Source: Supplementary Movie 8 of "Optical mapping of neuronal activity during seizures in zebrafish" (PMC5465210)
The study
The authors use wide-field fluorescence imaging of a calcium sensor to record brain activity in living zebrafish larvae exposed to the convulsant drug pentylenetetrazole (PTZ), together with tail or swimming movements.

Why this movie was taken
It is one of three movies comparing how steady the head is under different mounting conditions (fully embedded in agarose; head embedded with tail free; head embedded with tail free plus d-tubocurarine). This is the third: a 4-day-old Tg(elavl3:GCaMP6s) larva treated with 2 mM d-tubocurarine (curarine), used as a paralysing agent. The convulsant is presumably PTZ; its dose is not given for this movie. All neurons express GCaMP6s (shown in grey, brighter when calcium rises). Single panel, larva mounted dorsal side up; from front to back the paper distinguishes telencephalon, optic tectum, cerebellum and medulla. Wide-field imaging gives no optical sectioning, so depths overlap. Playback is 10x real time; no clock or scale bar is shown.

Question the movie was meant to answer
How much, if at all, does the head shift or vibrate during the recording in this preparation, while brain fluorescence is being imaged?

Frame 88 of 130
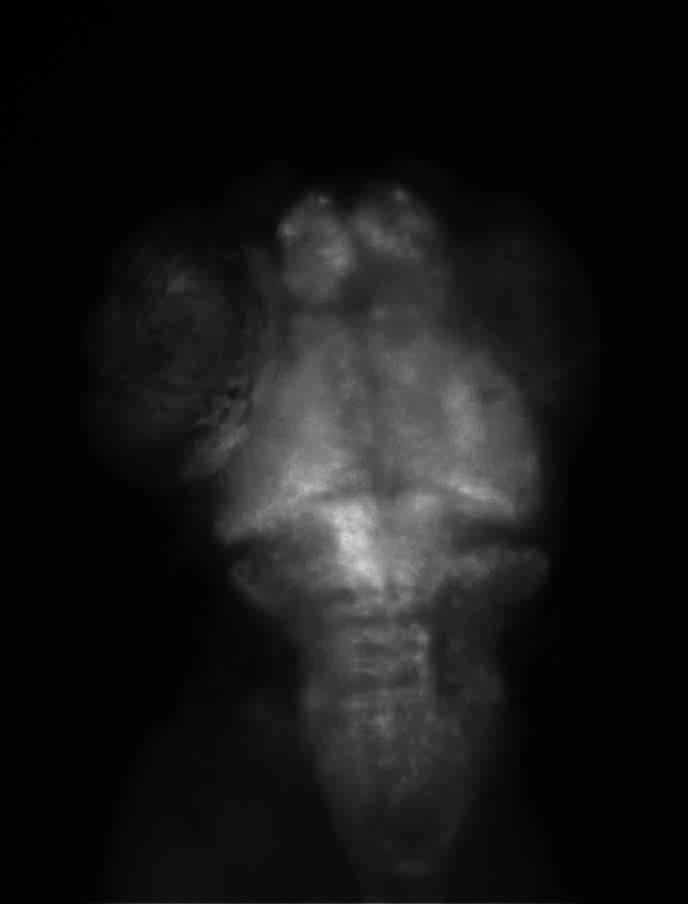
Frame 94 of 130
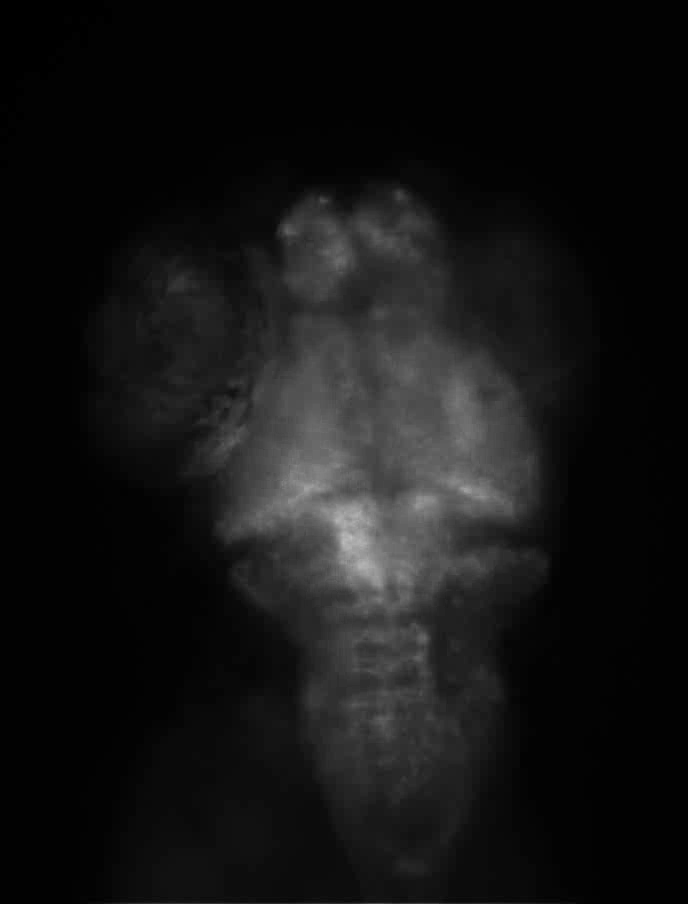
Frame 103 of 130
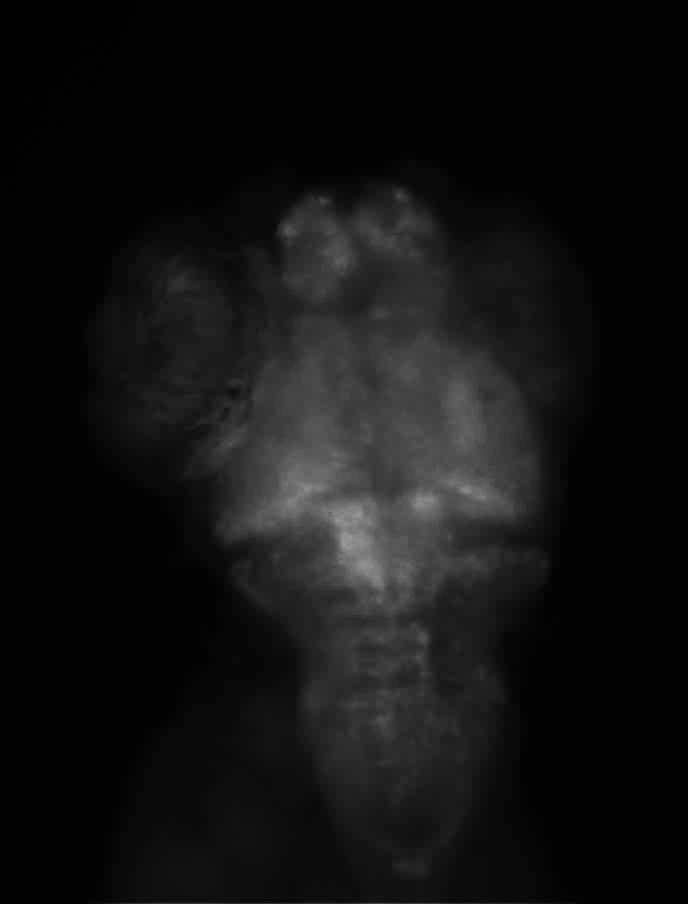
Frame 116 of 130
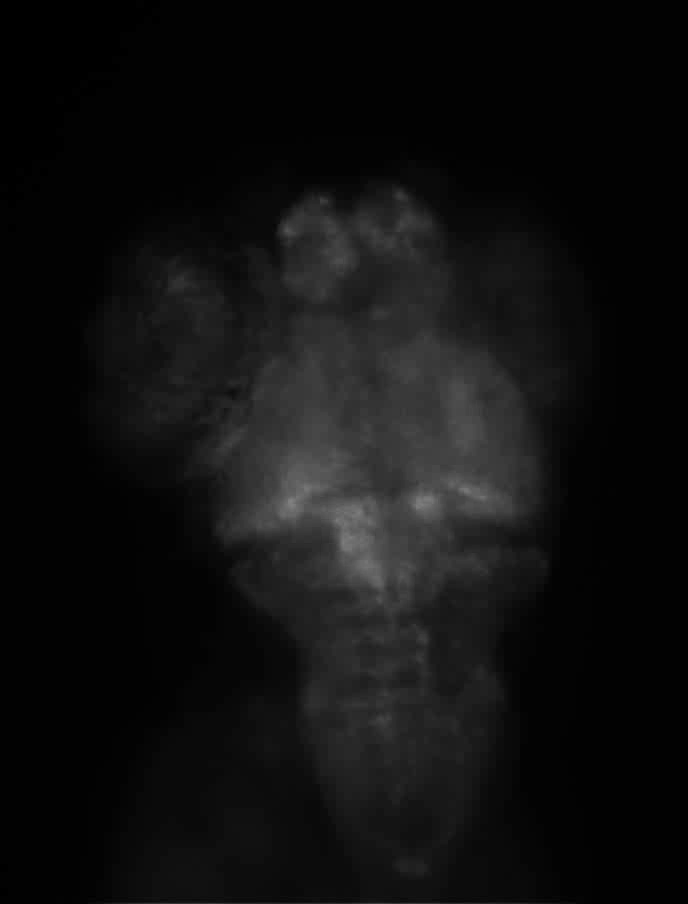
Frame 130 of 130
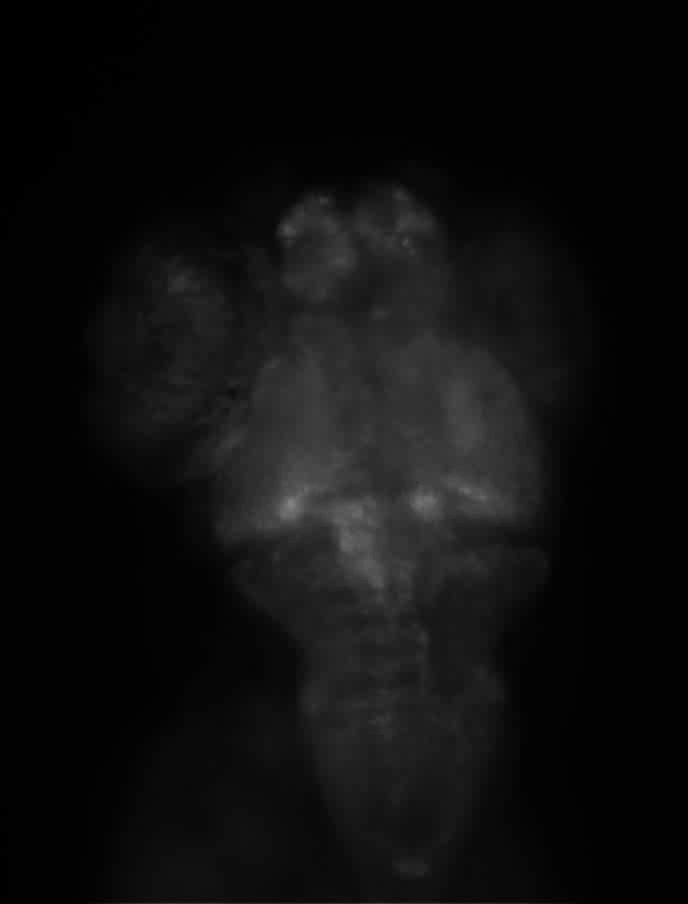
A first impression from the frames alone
Compact cell groups along the tectal-cerebellar border stay bright long after the discharge. Seen: as the brain fades, small discrete groups stand out, hold or lose little signal, and end among the brightest hindbrain-midbrain points. They were inconspicuous in frames 1-40, and the notes put two of them at nearly twice their frame 1 level. The compact spot on the first-ignited side lies well lateral. Its closest mirror position on the other side is the streak on the opposite tectal edge, while the other compact group lies close to the midline. More than one cell type may therefore be involved. Inference: a few border neurons may fire tonically after the seizure, clear calcium poorly, or be newly differentiated cells near the caudal tectal growth zone with weak calcium handling. An inhibitory or isthmic population active during postictal suppression is a more speculative option. A depth shift could also reveal them.

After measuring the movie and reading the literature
Back edge of fish midbrain recovers slowly after seizure
In two of three young zebrafish filmed close up, a thin band along the back edge of the main visual brain area stayed bright with the calcium sensor after a seizure while the neighbouring tissue dimmed, and in one of them two compact spots stayed brightest of all; the cause is untested.

When a generalised seizure ends in this curarised larva, the brain does not dim evenly. Tectum and medulla return to about their level before the discharge. A narrow band along the back edge of both tecta does not, and two compact spots in it remain 2.3 times as bright as before. Two quiet windows before the seizure never differ by more than 1.27 times.

What cannot be tested here: there is no red reference, no recording from the border, no marker of cell age or type, and no drug-free film at this magnification. The finding is a pattern of recovery, not a mechanism.

The margin half-decays in 35-37 frames, the spots in 37-44, tectum in 23-24. The left spot stays almost level over frames 97-121 while tectum falls by 30%. The first reader's observation holds, with one correction: the spots are a roughly mirror-placed pair, so position gives no reason to invoke several cell types.

Movement is 0.6 pixels or less and the eyes keep their texture. The spots never saturate. Clearing haze helps them show, but cannot make them brighter than before. A small depth change is unlikely, not excluded.

The slow margin appears in two of three larvae. In Movie 6 it half-decays in 31-38 frames against 21-29 in tectum, and keeps 14-24% of its rise against 4-8%; only the left side is clean, because the right shows a small renewed rise. In Movie 7, with two discharges, it is not clear. The compact spots occur in one of three larvae and may be individual, or damage.

Other results also narrow the reading. Medial cerebellum is almost as slow, margin and spots peak slightly later than tectum, and part of the Movie 6 margin is barely slower than the tectum in front of it. The likeliest account is a local difference in calcium recovery, from longer firing, slow removal, or both. This edge adjoins the growth zone that supplies young, poorly connected neurons, so cell age is a candidate, at about 30%. Continued firing is at least as likely.

The paper averages over large regions, including in its curarine figure, and I found no mention of this border in the text and figures opened. The nearest study found no difference in decay time between large regions, which counts against broad differences but does not test a thin margin. Seven searches, with most papers read by keyword, found no report; that is a limited negative. A light-sheet recording with a red reference and a newborn-neuron label would decide.

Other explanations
1. Continued firing of border neurons of any age: for, the left-spot plateau, later margin peaks (frames 57-65 v 55) and the renewed rise in Movie 6's right margin; against, no electrical record. About 35%.
2. Depth shift or swelling exposing bright cells: against, in-plane shift 0.6 px or less, eye texture r 0.91-0.92, gradual emergence, similar band in a second fish; for, wide-field, no red reference, border texture r only 0.61. About 12%.
3. Unmasking of constantly bright cells as haze fades: helps explain late visibility, but cannot explain 2.3 times the pre-discharge brightness when tectum is back at baseline.
4. Display saturation: against, spots never reach 254 and their peak rise (138-142) resembles tectum's (137-155). Sensor saturation is not tested. About 5%.
5. Compression: steps every 12 frames explain the last upturn, not the main effect.
6. Damage or calcium overload, possibly from the drug combination (the paper says curarine often killed larvae in the high-throughput assay): could explain the spots, seen in one curarised fish only, about 20% for the spots; less apt for the Movie 6 band, where no curarine is stated.

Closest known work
Nearest: PMC9139036 (opened by keyword), light-sheet GCaMP6s before, during and after PTZ seizures. Same: long ictal calcium events and reduced postictal activity. Differs: ten large regions, no border; it found no significant difference in decay time between regions, which speaks against large regional differences (our slow cerebellum included) but does not test a thin margin. What is left as new: a sub-regional map of slow recovery at the posterior tectal margin, in 2 of 3 larvae, and two persistent foci in one.
PMC6424556 (opened in part): onset order and interictal tectal ensembles; no recovery map in the section read.
PMC6707163 (opened by keyword): over 90% of neurons active in seizure; no persistent margin in the passages returned.
PMC13550772 (opened by keyword): reduced post-seizure responses and stronger glycinergic inhibition at the Mauthner cell; different site.
PMC6477100 (opened by keyword): newborn tectal neurons and the posterior proliferation zone; no seizures.
PMC8044138 (search result only): spreading depression after seizures in mouse.

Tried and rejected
Rising ring-subtracted contrast (left spot -11 to +42) as proof of rising calcium: dropped, because unequal scatter could give it. Late absolute rise of the left spot: dropped, compression refresh. 'Two positions, so several cell types': rejected, roughly mirror-placed. 'Margin stops abruptly': dropped, true at the sampled point in Movie 8 (24 v 35-37 frames) but not in Movie 6 (29 v 31-38). Movie 7 ratio map: no peak above 1.3; both its windows follow a discharge, so it neither supports nor cleanly refutes. The highest Movie 6 ratio is at a cerebellar tip (1.76), not the tectal margin (1.70). Movies 1 and 4: too coarse. Real-time conversion: not made, file frame rate unavailable; times are in frames.

